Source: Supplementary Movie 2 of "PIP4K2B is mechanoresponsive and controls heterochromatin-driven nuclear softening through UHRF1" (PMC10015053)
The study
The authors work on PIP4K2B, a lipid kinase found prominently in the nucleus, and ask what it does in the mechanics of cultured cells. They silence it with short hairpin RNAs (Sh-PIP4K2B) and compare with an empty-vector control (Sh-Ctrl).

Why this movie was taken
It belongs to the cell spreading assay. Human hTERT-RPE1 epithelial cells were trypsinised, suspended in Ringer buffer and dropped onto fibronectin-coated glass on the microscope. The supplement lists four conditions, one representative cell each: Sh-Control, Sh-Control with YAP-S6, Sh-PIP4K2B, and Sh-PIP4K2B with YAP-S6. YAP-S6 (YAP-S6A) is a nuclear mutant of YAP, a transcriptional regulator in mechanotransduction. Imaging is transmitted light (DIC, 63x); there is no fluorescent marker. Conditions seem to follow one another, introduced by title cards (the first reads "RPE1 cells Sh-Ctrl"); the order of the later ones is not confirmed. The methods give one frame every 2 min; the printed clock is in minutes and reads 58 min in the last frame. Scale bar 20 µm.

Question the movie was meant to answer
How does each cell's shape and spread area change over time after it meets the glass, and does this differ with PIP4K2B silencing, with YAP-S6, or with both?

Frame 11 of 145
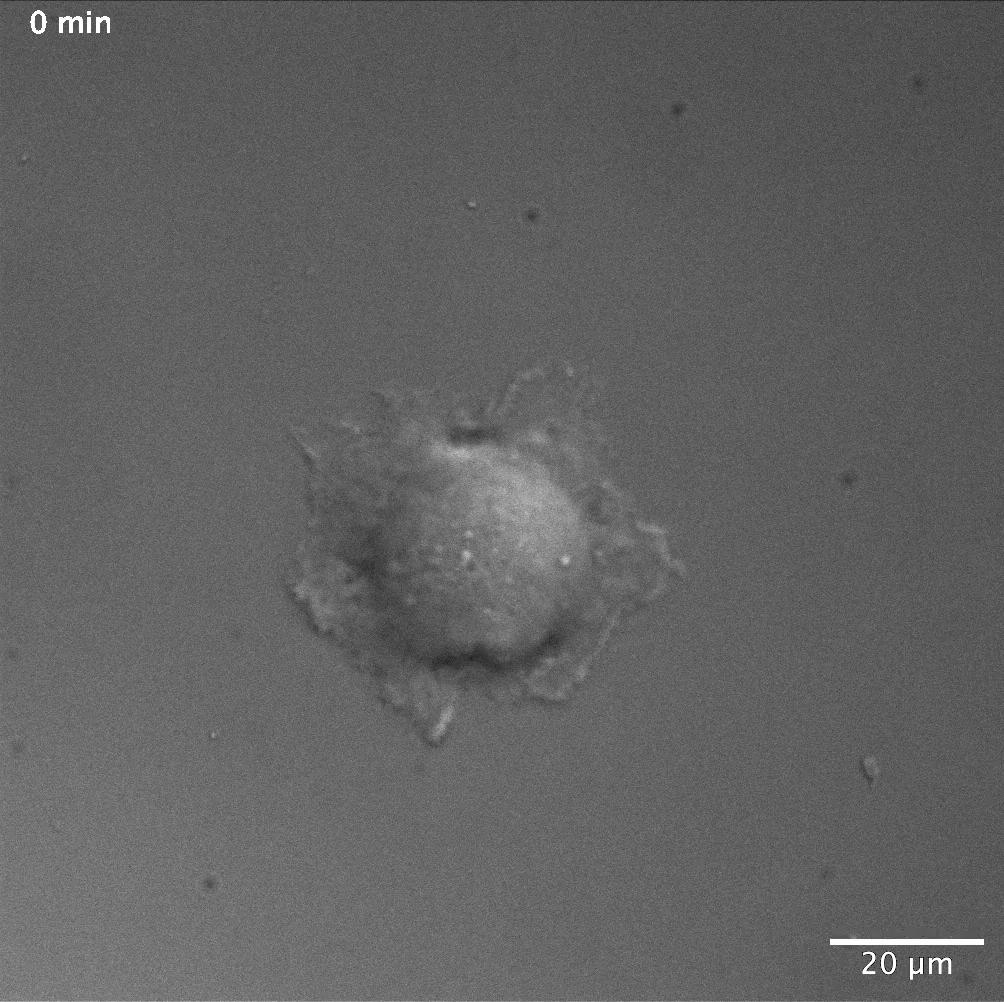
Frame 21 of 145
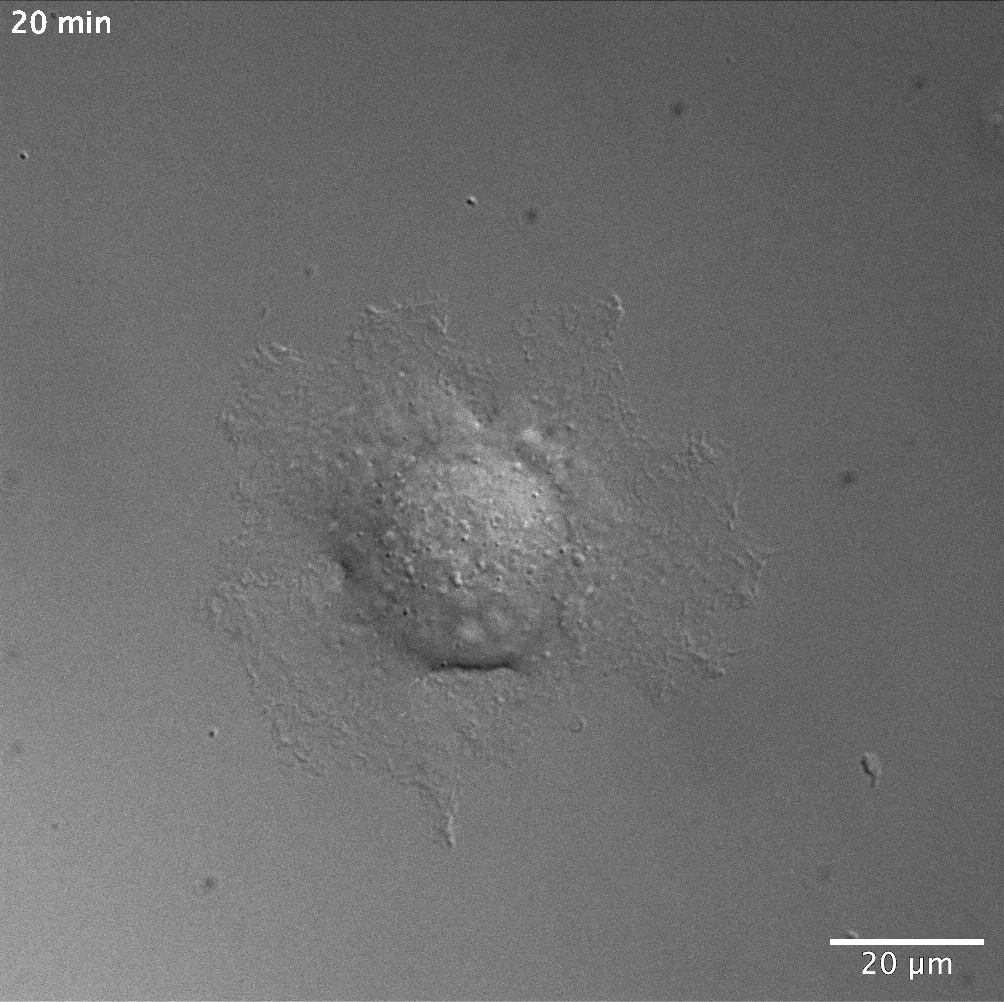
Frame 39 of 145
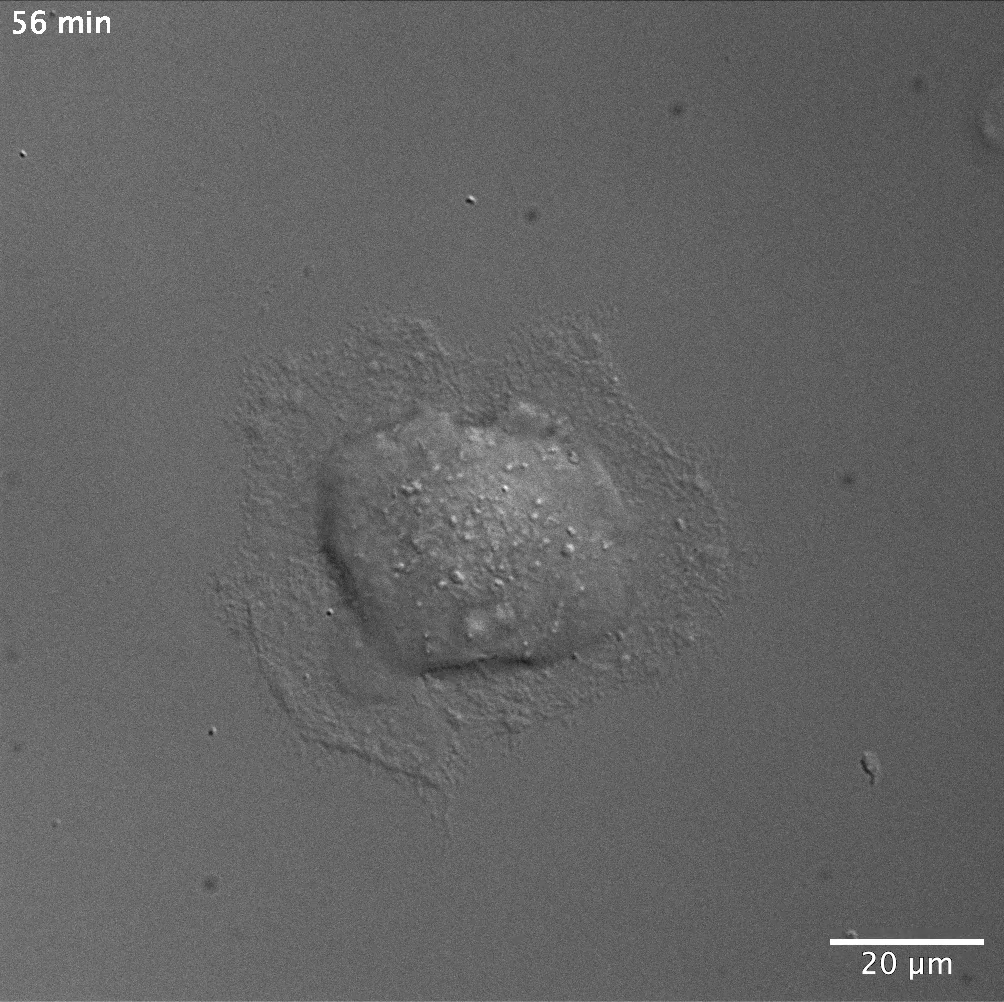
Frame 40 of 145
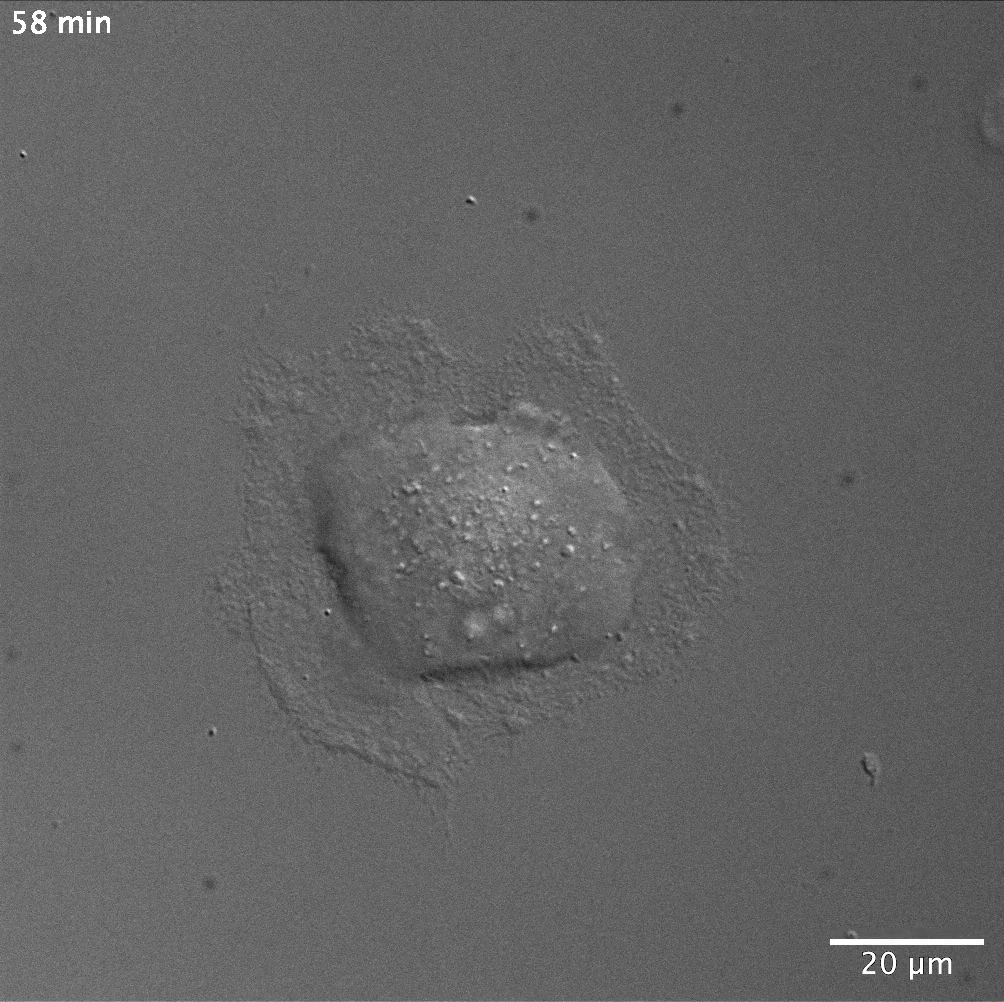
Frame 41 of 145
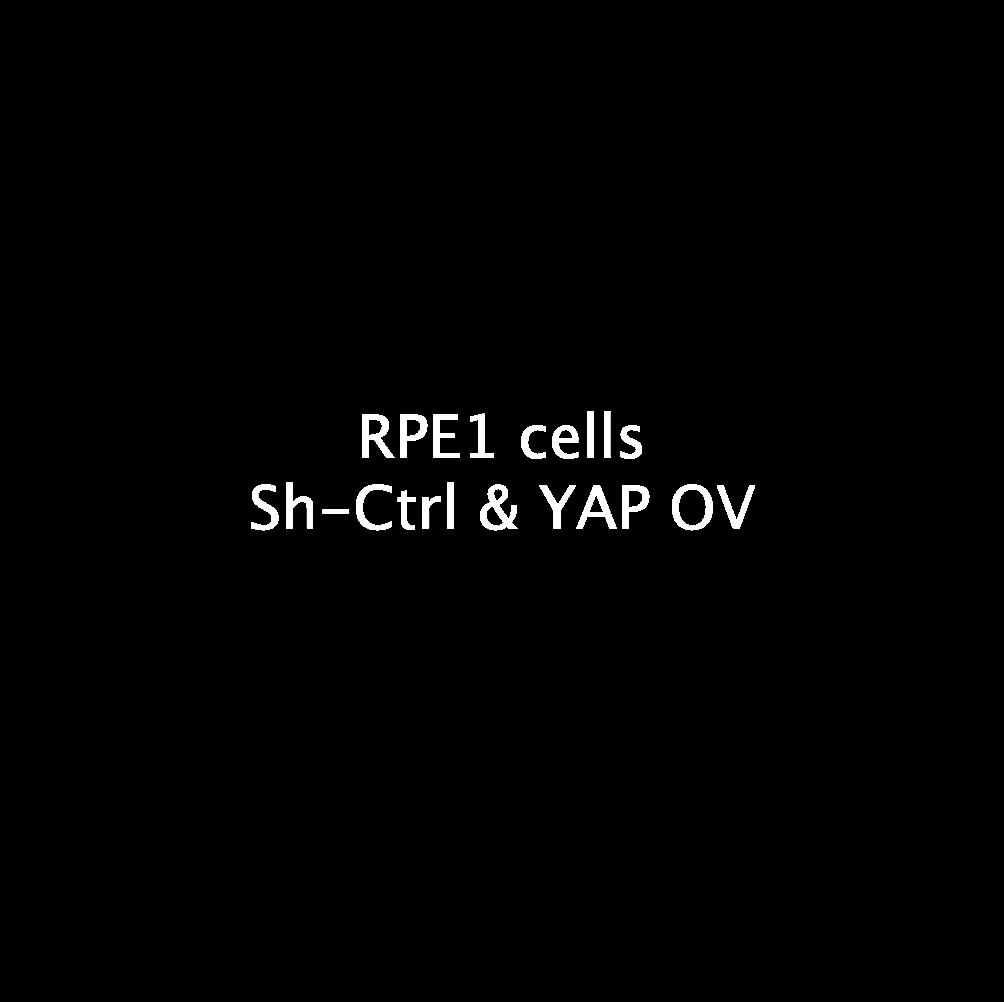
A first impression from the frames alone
A fixed, straight crease pins one side of the body while the other sides broaden. Frames: a dark crease marks the foot of the dome from the first minutes. It stays at almost the same place through 58 min, even while the body widens elsewhere. On the contact sheets it appears to lengthen from roughly 12 to 20 µm and to change from wavy to straight. The notes mention an abrupt border but not that it is immobile. Inference: this may be a contractile actin bundle or a line of firm adhesion that stops cytoplasm flowing across it, giving the cell an early asymmetry. DIC shading exaggerates this flank, but shading alone does not explain the fixed position or straightening.

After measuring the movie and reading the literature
Near-still border on one spreading cell's body
In one of five spreading cells, the lower edge of the thick cell body stayed within about 2.5 micrometres for most of an hour while the right edge moved out 7-9.5 micrometres in the last 12 minutes; a left edge was held too, and straight edges also occur in other cells, so this looks like an ordinary anchored border, with its cause untested.

What could not be tested comes first: adhesion, actin, myosin and tension are invisible in DIC, and the durable crease occurs in one of five spreading cells viewed. Movie 3 shows already attached cells at low magnification and cannot test it.

A suspended cell spreading on fibronectin extends a thin lamella around a thick dome. In this control cell a dark line marks the bottom foot of the dome in all 30 frames. From 6 min, after drift correction, it stays within 1.6 um at its middle and 2.5 um at its left part. It is near-still, not fixed: it creeps in, returns, and its line turns by about 16 degrees. Its length falls from 21 to 12 um, then rises with a dip to 21 um; it is straight at 12-14 min, bowed at 34-44 min and straight again at the end. The first reader's trend holds only from 12 min.

"One side" does not hold. The left foot is also near-still from 10 to 48 min, and the top from 36 to 56 min, though its tracking is unstable earlier. DIC shading made the bottom look special. The broadening is late: the right border is about still until 46 min, then moves out 7-9.5 um by three measures. A fourth, radial tracker missed it by staying on an inner edge. Until then the interior barely moves, so early stillness needs no barrier.

Straightness is weaker evidence than it looks. The straightest 11-um stretch of rim has a late rms of 0.06-0.15 um here (6 of 6 frames), but 0.06-0.32 in the YAP control and 0.12-0.42 in the Movie 1 control. The ranges overlap; what differs here is that the stretch keeps one azimuth. The knockdown cell also has flat edges between spiky contacts, by eye.

The most economical reading is a body foot held by ordinary adhesion and tension in some sectors, with flattening going out where it is not held; passive stillness is a close rival. Straight bundles between immobile adhesions are known (PMC4714978), as are tension-shaped contours (PMC8391736) and quiet beside moving edge sectors (PMC2581916). A barrier to cytoplasm or a source of asymmetry is untested.

The paper measures only spreading ratio. Fig. 5F shows this cell, with a "30'" panel resembling the movie at 54-58 min, so absolute times may be off by twofold. Labelled spreading of many cells would decide the cause.

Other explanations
1. Passive stillness, no anchor (35%). For: interior patches move about 1.2 um or less between frames 23 and 38, not drift-corrected, and the right border is still until 46 min, so early stillness needs no barrier. Against: the 7-9.5 um right move versus 1-2.5 um at the bottom.
2. DIC polarity and focus as the whole cause (10%; a contributor for certain). For: bottom and left appear dark, top bright; spots shift up to 5 px early, when the line looks wavy and long. Against: after 10 min spots are nearly stable, yet line shape and the right border change.
3. A dedicated contractile bundle or barrier that stops cytoplasm and sets early asymmetry, as first proposed (5%). Not excluded, but the left is held as well, and neither flow across the line nor a later polarity was tested.

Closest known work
Nearest: PMC4714978 (opened): arcs fuse into straight contractile bundles anchored at both ends, with end adhesions immobile after ablation. Same: a line that straightens while nearly in place. Differs: labelled actin in spread U2OS cells, not the body foot in DIC.
PMC8391736 (opened): contours between adhesions set by line and surface tension. Differs: outer cell edge, mainly micropatterns, curved inward.
PMC2581916 (opened): late spreading mixes quiet and moving edge sectors, traction rises. Differs: outer edge, not body border.
PMC2535565 (abstract only): adhesions set the lamellipodium-lamellum boundary. Differs: another boundary.
Left as new: only a descriptive case, 1 cell, of a body-lamella foot near-still on some sides while another advances.

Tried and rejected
My earlier claim that late straightness clearly exceeds controls is withdrawn: the fixed-sector test gave 0.07-0.22 um late here, but 0.23 in one YAP-cell sector and 0.25 in Movie 1, and the fair test overlaps. The claim of a top held from 10 to 58 min is narrowed to 36-56 min. Upper-left and lower-right trackers gave no stable result, so outward spread there is by eye only. Threshold tracking of the left crease switched features. The YAP fit fails at frame 62. The first drift script failed. The Movie 1 crescent shift of about 4 um is not drift-corrected. Frame differences show no duplicated frames in 11-40.

